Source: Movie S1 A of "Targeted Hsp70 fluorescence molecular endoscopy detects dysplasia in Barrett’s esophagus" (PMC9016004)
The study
The authors test a labelled 14-mer peptide, Hsp70-TPP, designed to bind membrane Hsp70, as an imaging agent in patient-derived organoids, a mouse BE model and resected human esophagus.

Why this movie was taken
To follow the peptide in a living human BE organoid (probably line Hu108; the paper calls it non-dysplastic in one place and dysplastic in another). Organoids were freed from Matrigel, incubated about 10 min with carboxyfluorescein-labelled Hsp70-TPP (100 µg/ml according to the figure legend), washed, re-embedded in Matrigel and filmed at once. Left: bright field. Right: FITC channel, green, reporting the labelled peptide. Epifluorescence, about one frame every 2 min, 0-7.5 h. Exposure was automatic and brightness/contrast were adjusted, so overall brightness may not be comparable between frames. No clock or scale bar is visible in the frames supplied.

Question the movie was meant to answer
Where is the peptide signal relative to the organoid, and does its distribution change over time?

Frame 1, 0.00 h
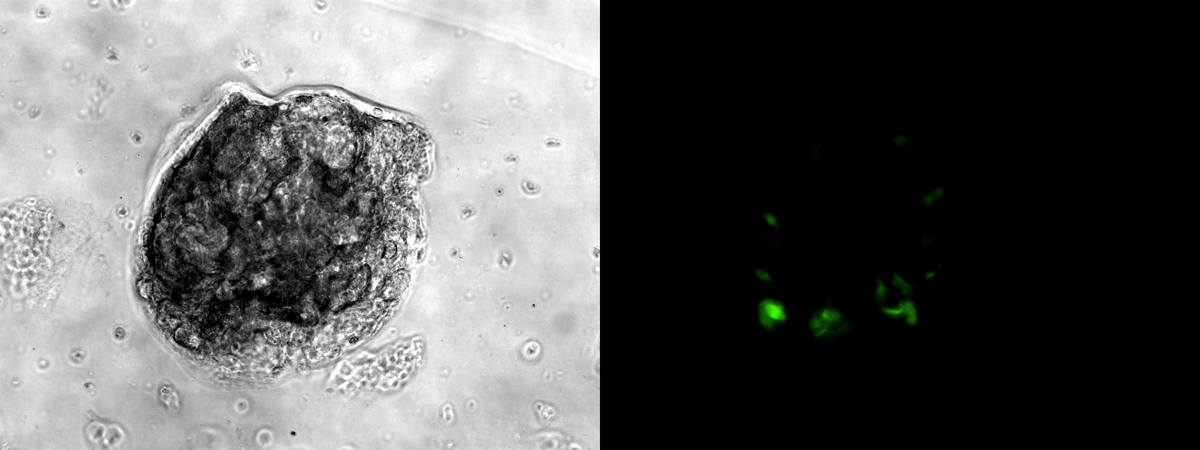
This is a living organoid grown from Barrett's epithelium, the intestine-like columnar lining that replaces squamous epithelium in the refluxed esophagus. In such organoids the cells' basal side usually faces the Matrigel and the apical side faces a lumen that collects mucus and shed cells. Here a dense, folded mass fills the interior, probably packed epithelium plus retained material, and a paler rim of rounded, granular cells borders part of it.

Hsp70 is normally an intracellular chaperone, but some stressed and neoplastic cells also display it on the plasma membrane, where Hsp70-TPP is designed to bind and, in tumor cells, be internalized. The movie asks where the peptide goes after a brief exposure.

At the start, labelling is already patchy: a few cell-sized or clustered patches form a broken arc within the organoid's outline, strongest where the dense mass meets the paler rim. Most of the organoid and the neighboring cell clusters show no detectable signal, so exposure to peptide alone does not explain the pattern. The labelled cells may carry more surface Hsp70, but leaky, dying cells could also take up peptide. The dark core may reflect poor penetration or blocked light. Epifluorescence at this scale cannot separate membrane-bound from internalized peptide.

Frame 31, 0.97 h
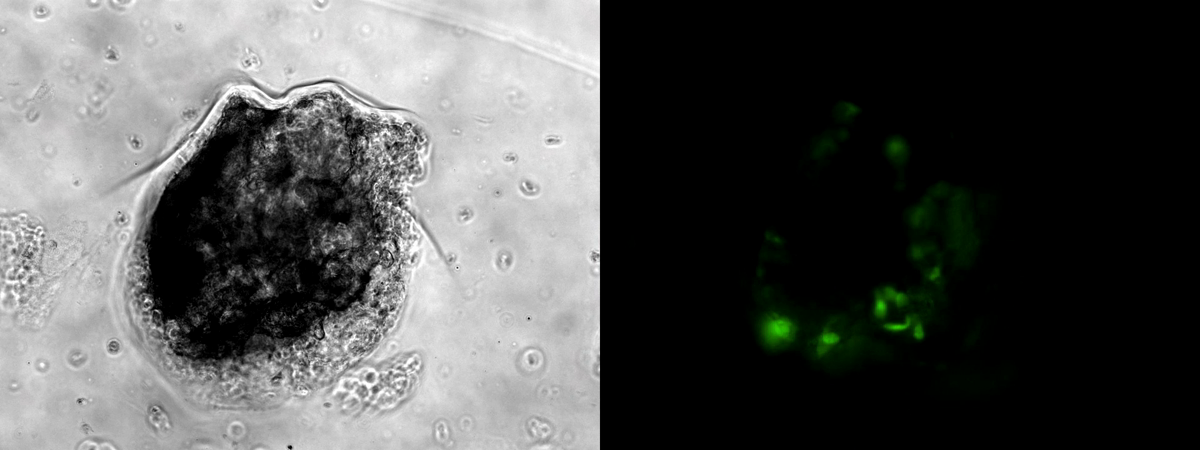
The organoid is spreading, not compacting, as it settles into fresh Matrigel. Its dense core darkens progressively, but its lower edge moves outward by about 7% of the core's height while its upper edge stays put. The paler rim of rounded, granular cells broadens because the outer border advances farther still. The neighbouring clusters and the gel below and to the left are displaced away from the organoid too, as if pushed, while the gel above and to the upper right hardly moves. Swelling, or a rounded mass flattening as it settles, could do this; the darkening could reflect thicker packing or contrast scaling. Thin lines run from its flanks into the gel by the end, the left one where the outer border is lifting off the core, so they are probably folds or edges of the gel interface.

The peptide-positive cells now form a fuller, still uneven ring around the unlabelled core. The original lower patches persist, carried outward with the tissue, while fainter signal appears through the right-hand rim and upper edge and one left-hand patch dims. With free peptide washed away, this could reflect residual peptide redistributing, or weak label revealed by focus or automatic exposure. One cluster shows bright outlines around dark centres, compatible with membrane or peripheral cytoplasmic label; internalization remains unproven.

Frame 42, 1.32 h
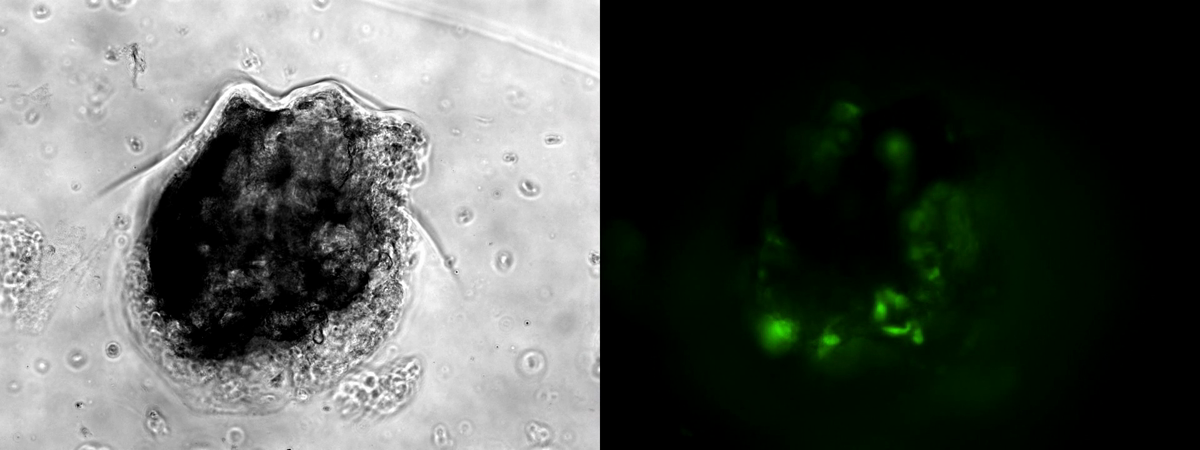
The labelled cells are holding their peptide in place: over about 20 minutes the same patches along the lower and right-hand rim keep their positions and shapes. The cluster with bright outlines around a dark centre keeps that pattern, so neither redistribution within these cells nor spread from cell to cell can be resolved.

What changes is a faint haze, which builds steadily beyond the organoid's edge into the surrounding gel, broadest beside the lower right. Peptide shed by cells or left in the Matrigel could contribute, but lengthening automatic exposure could equally reveal gel background. The rim's weaker signal rises alongside the haze, making real recruitment of newly labelled cells less convincing than the earlier widening suggested. The core now looks darker than the gel around it, favouring blocked light, so absence of peptide there cannot be concluded.

The dense core has almost stopped spreading, but the left-flank border and the neighbouring clusters still creep away from it, so the surrounding gel has not finished adjusting. Softer cell detail probably reflects focus drift.

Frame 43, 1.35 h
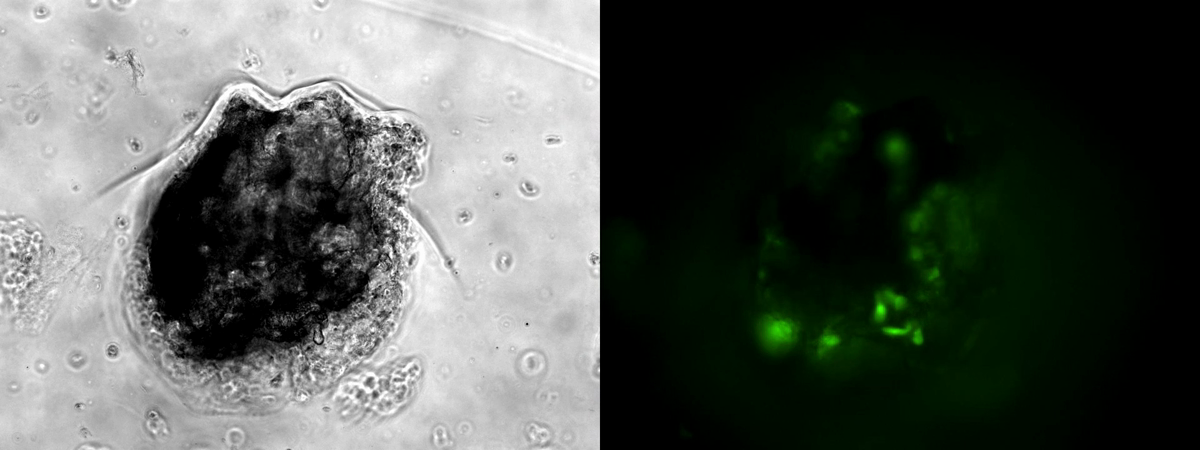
The organoid probably did not change over these two minutes. The peptide-positive cells along the lower and right-hand rim keep the same positions and outlines. The cluster with bright edges around a dark centre looks about a fifth brighter, while the lower-left patch dims slightly; opposite changes this fast fit a small focal shift better than uptake or release. The right-hand rim and the haze beyond it change too little to interpret.

The stability still says something about how the label is held. A free 14-mer should diffuse across a cell within seconds, so discrete patches persisting more than an hour after washing imply that the peptide is bound, enclosed in cells or trapped in debris. Binding to membrane Hsp70 followed by internalization would fit, but so would sticking inside dying cells. The same mobility makes a leftover pool of free peptide a less likely source of the haze unless cells keep releasing it; out-of-focus fluorescence probably contributes.

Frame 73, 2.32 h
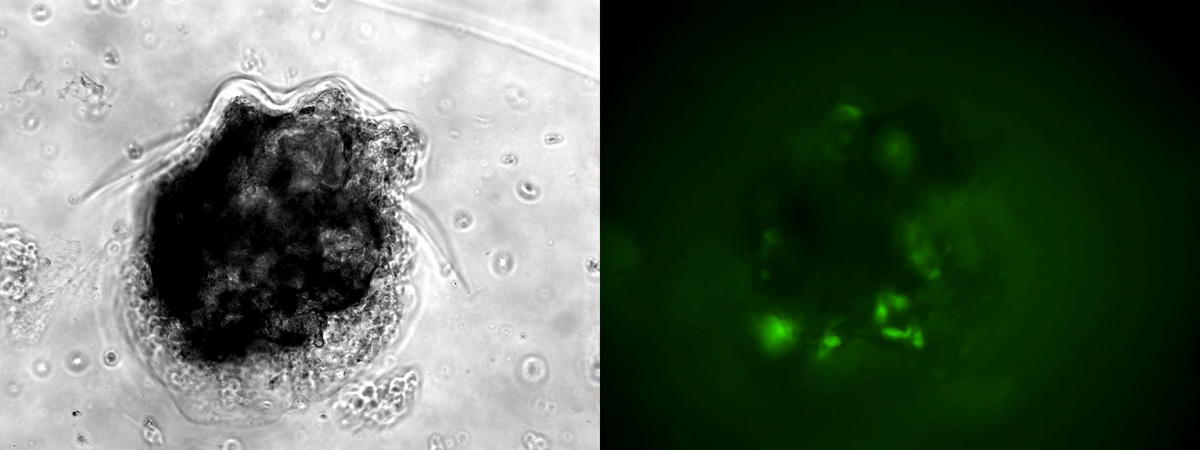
The organoid's labelled cells now separate into firm and weak holders of peptide. The lower clusters keep their places and bright outlines, including the one with a dark centre, while the right-hand rim and a patch in the upper core gradually lose definition. Meanwhile the haze climbs steadily and fills the illuminated field. Longer exposure alone should also brighten the strong patches, and they do not brighten, so their contrast over background is genuinely falling, unless the contrast adjustment altered it. Weakly held peptide leaving cells for the gel could explain this. So could internalization: in cultured tumor cells this peptide reaches lysosomes after about an hour (PMC4148261), where acidity would be expected to dim carboxyfluorescein. Photobleaching offset by longer exposure, plus focus drift, could too. No inward spread or newly labelled cell is evident.

The tissue's surroundings are still rearranging. On the left flank the outer border moves steadily away from the core, whose edge there hardly shifts, so a clear gap opens between them and the flank lines reach farther into the Matrigel. That is the opposite of epithelial pulling; fluid collecting under the border, or gel separating from the tissue, would fit. The dense core's lower-right border becomes smoother and more sharply set off from the granular rim. The core stays darker than the haze, again consistent with blocked light.

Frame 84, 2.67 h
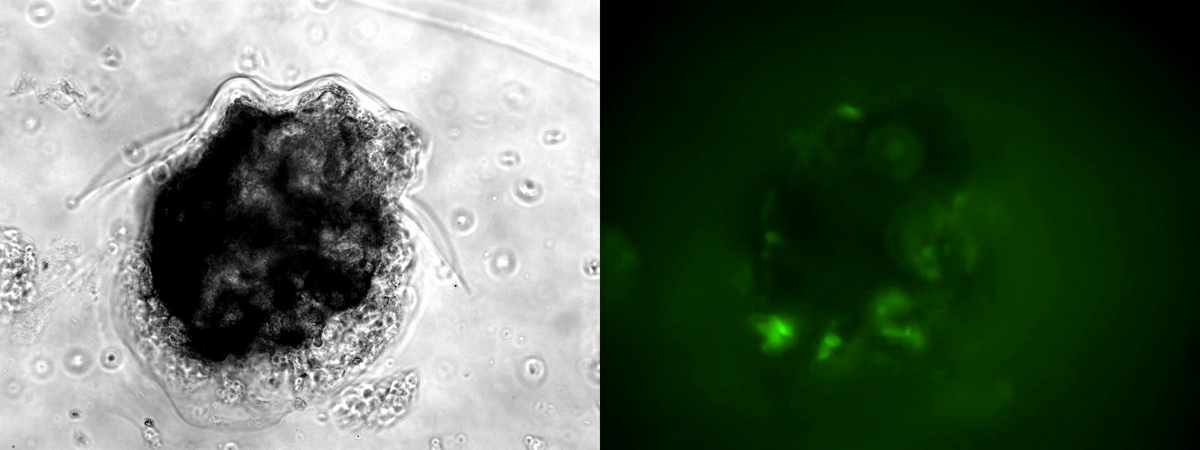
The organoid itself probably did little here. Its folded upper edge and dense core hold their places while the left-flank border keeps creeping outward, and cell detail and the label pattern switch together in one step between 2.41 and 2.45 h, then stay nearly constant. A jump that sudden, affecting the neighboring clusters too, points to a new focal plane rather than to tissue remodelling or peptide transport.

The new plane shows that peptide-positive cells sit at several depths. The lower-left patch, previously a diffuse glow, resolves into a compact, lobed cluster that lies over a clump of rounded, granular cells at the core's edge, so it is probably several adjacent cells. The cluster with a dark centre blurs. Small patches at the upper and left edges sharpen, so my earlier reading of weak holders losing peptide was partly a focus effect.

Label therefore remains in discrete peripheral groups after more than 2.5 hours, consistent with bound or enclosed peptide. Neither inward spread nor a clear further rise in haze is evident.

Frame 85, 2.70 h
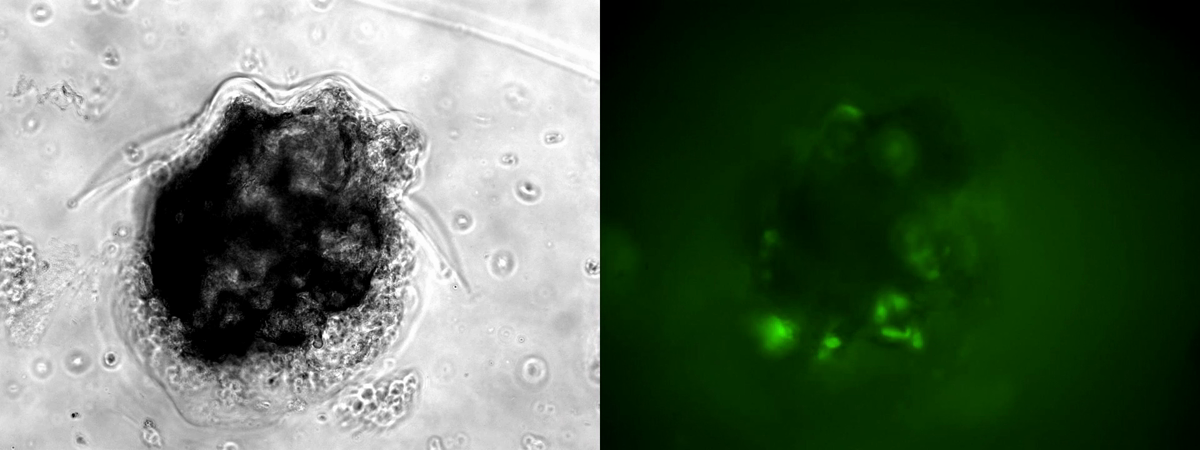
The organoid probably did not change its labelling in these two minutes; a different depth came into focus. The cluster with the dark centre sharpens and looks brighter, while the lower-left patch blurs into a glow and small spots at the upper and right-hand rim soften. Cells taking up or passing on peptide would be unlikely to produce such opposite changes at once, and bright-field detail shifts too while the dense core, folded edge and flank lines stay put.

In this plane the dark-centred cluster resolves into separate compact spots and a short bar around an unlabelled gap. Peptide evenly covering one cell's membrane should give a more continuous ring, so my earlier reading of outlines compatible with membrane or peripheral label now looks weaker. Several labelled cells or fragments around an unlabelled cell or space, or peptide gathered in clumps, would fit equally well. Its persistence here after the previous plane blurred it supports stable retention, but does not show whether those cells are alive or the peptide is internalized.

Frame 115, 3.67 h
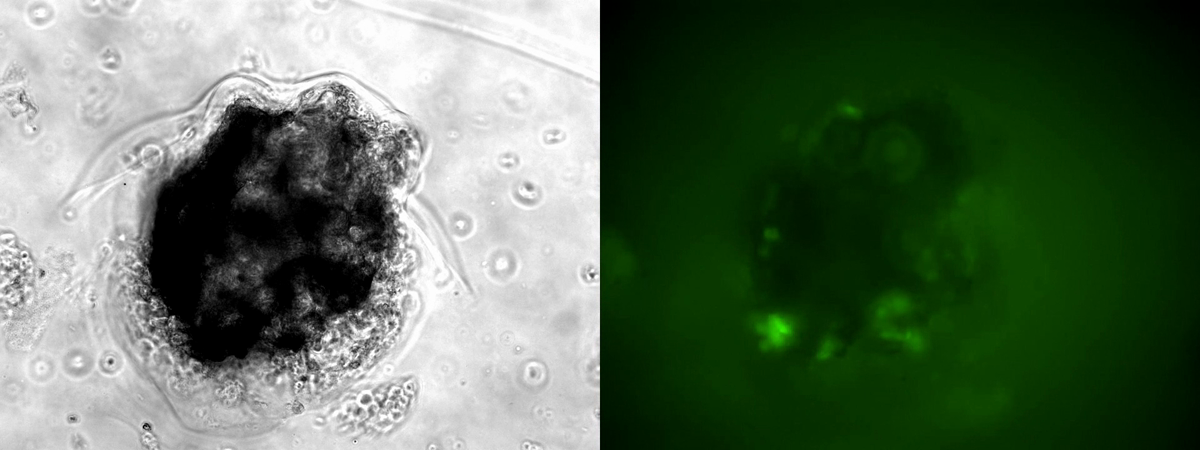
The organoid's labelled cells mostly hold their peptide in place while the border and gel beside them move. After a few alternations the plane settles by about 2.9 h: the lower-left patch resolves into its lobed cluster and the dark-centred cluster blurs to a broken arc. After that, the peripheral groups keep their positions and the right-hand rim fades gradually. The small patch between the two lower clusters behaves differently: it loses about a fifth of its brightness in roughly six minutes near 3.5 h while both neighbours stay nearly constant. Bleaching or exposure would not single out one patch, so a leaking or shifting cell is possible, though a very local change in depth could look similar.

On the left flank, the outer border bows farther outward, and a small round body, nearby debris and the neighbouring cell cluster creep away from the organoid, while landmarks on the right move less. The dense core's area changes by only about 1%, so the widening clear space lies outside the tissue. Fluid collecting there, or Matrigel relaxing and separating from the epithelium, fits better than growth. No inward peptide spread is evident.

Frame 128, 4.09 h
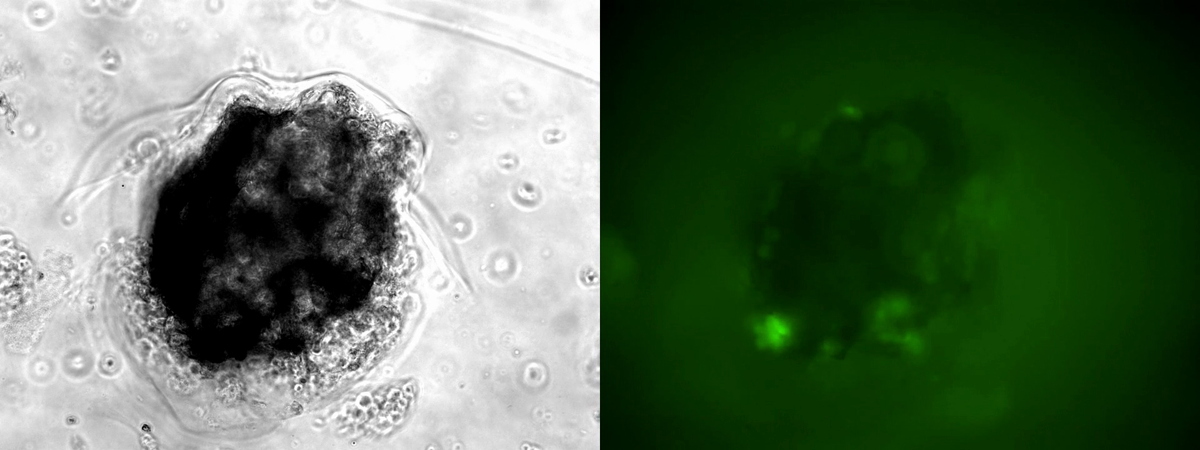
The organoid's labelled groups lose peptide signal one at a time and in sudden steps. Near 3.85 h the small patch between the two lower clusters drops by about a fifth within a few minutes, having nearly nothing left above background afterwards. Near 4.0 h the brightest spot on the left flank loses about two thirds of its contrast within about four minutes. The lower-left and dark-centred clusters change by only a few percent, and rim cell detail stays steady, so bleaching, exposure or a large focal jump would not explain it.

An abrupt loss confined to one cell-sized spot is what a cell losing membrane integrity might show: in other dying cells the plasma membrane ruptures suddenly (PMC6294780), and enclosed peptide would then escape. A labelled cell or fragment slipping out of focus or behind opaque tissue is the main alternative. The lower-left group still encloses or binds its peptide firmly. No newly labelled cells or inward spread appear, so lost signal is not visibly passed to neighbours.

The tissue itself is nearly still apart from the left-flank border, which keeps lifting outward. A small bright body in the core's right side fades by about 3.9 h, perhaps a cell shifting out of focus; the core's own border holds.

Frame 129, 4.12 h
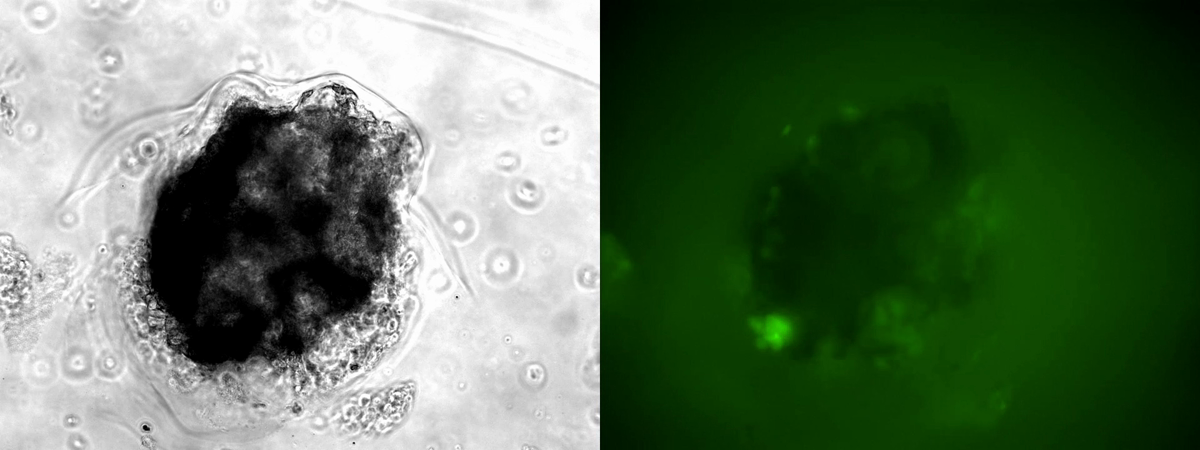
The organoid probably changed little in these two minutes; another focal jump exposes a different set of labelled cells. Granular rim cells and the folded upper edge change sharpness together, while the core's outline and flank lines hold. Spots sharpen along the upper-left and left flank and right-hand rim as the dark-centred cluster fades into a diffuse patch, too abrupt and too mixed for peptide moving between cells.

The lower-left cluster stays brightest in both planes, so it probably spans more depth or holds much more peptide. The left-flank spot that had just faded does not return, although another on the same flank sharpens; that modestly favours a real loss, though it may simply lie at a depth neither plane reaches.

The neighbouring clusters also carry weak label: a small spot sharpens at one end of the lower-right cluster, and the left one's glow gains structure. Retention is therefore not unique to this organoid, and my first note's "no detectable signal" there probably missed weak or out-of-focus label. Whether those cells display Hsp70 or are dying remains open.

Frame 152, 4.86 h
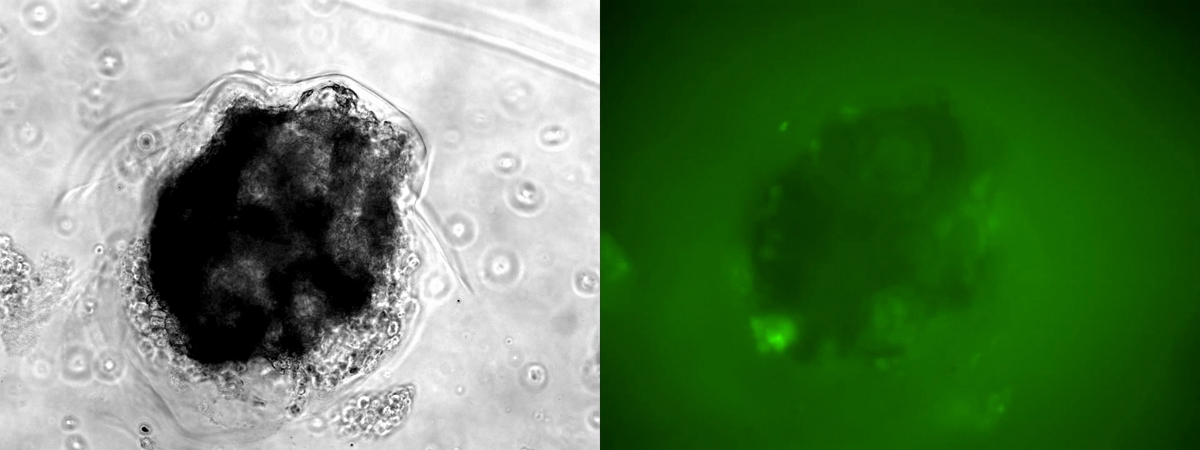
The organoid's labelled groups stay where they were while the background they sit in brightens. The haze rises slowly at first, then steps up over roughly ten minutes from about 4.65 h. Gel, dense core, right-hand rim and lower-left cluster all brighten together in that step, by broadly similar amounts, so this is not peptide moving from one cell group to another.

A simple lengthening of exposure should lift the brightest cluster most, which it does not. Diffuse out-of-focus fluorescence, including any peptide released into the gel, or a change in display scaling would fit better. Either way, the rim's gain is poor evidence for fresh uptake, and the lower-left cluster stands out less from its surroundings even though it is slightly brighter at the end.

The core and folded upper edge keep their shape, while the left-flank border continues to bow outward. No labelled group moves inward, so the distribution stays patchy and peripheral after nearly five hours.

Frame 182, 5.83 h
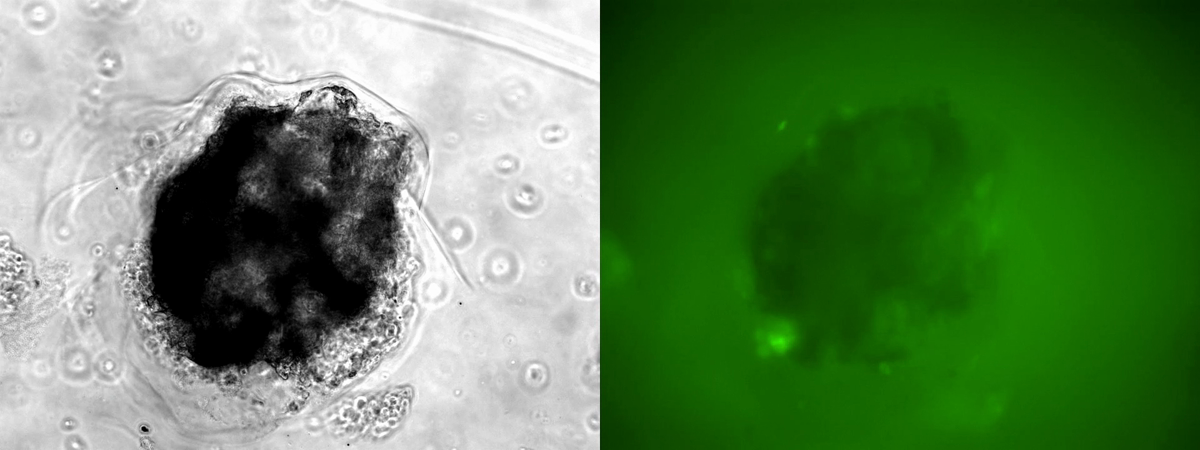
The organoid's peptide-positive cells go on losing label separately rather than passing it on. The upper left-flank spot disappears within about ten minutes near 5.1 h, while the one lower on the same flank weakens only slightly. The spot at the end of the lower-right neighbouring cluster fades over about half an hour from 5.4 h. The lower-left cluster stays brightest, though its left part dims, the right-hand rim spots hold their contrast, and a speck beyond the upper-left edge stays sharp throughout. Haze rises only slightly, so neither background nor a general focus change explains such uneven timing well. Individual cells leaking or shifting would fit; bleaching would be more synchronous. The speck may be a labelled fragment trapping peptide rather than a living cell.

The dense core is almost static. On the left flank the curved border lines still creep outward and lengthen, but higher on that flank the border stops advancing near 5.3 h and begins to draw back. The clear space is therefore changing shape as well as growing, supporting movement of fluid or gel outside the tissue over organoid growth. No label moves inward.

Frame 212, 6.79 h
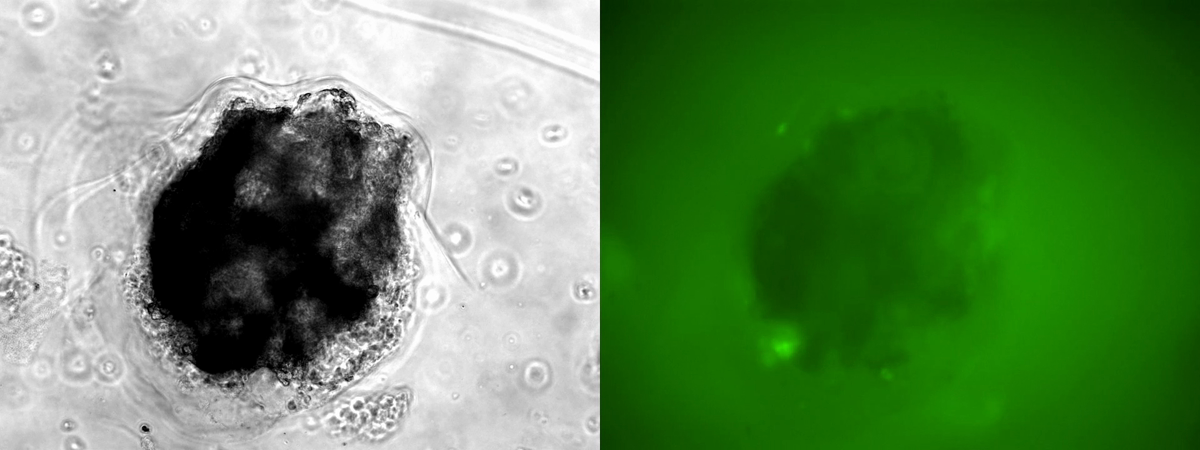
The organoid's strongest label is still carried by the same lower-left group, and that group now moves with the tissue. The core's lower edge and lower-right lobe creep outward slightly, and the bright spot shifts gradually with them, while debris in the gel and the lower-right neighbouring cluster barely move. This argues against peptide stuck to fixed gel debris and fits bound or enclosed peptide in cells or fragments attached to the organoid. It still does not separate living Hsp70-displaying cells from dying ones.

The last clear left-flank spot vanishes within about four minutes near 6.2 h after holding steady, another abrupt, solitary loss that a cell rupturing or slipping from view could cause. The neighbouring clusters instead blur slowly into the haze, while the right-hand rim spots nearly hold their contrast. The upper-left speck softens only slightly late on, so general focus drift is probably small.

The outer border high on the left flank draws back toward the core while farther down it almost stops advancing, so the clear space there is no longer simply expanding. Paler, grainy areas in the core broaden subtly, perhaps through slow settling of packed material, although focus could mimic this. No label visibly moves into the core.

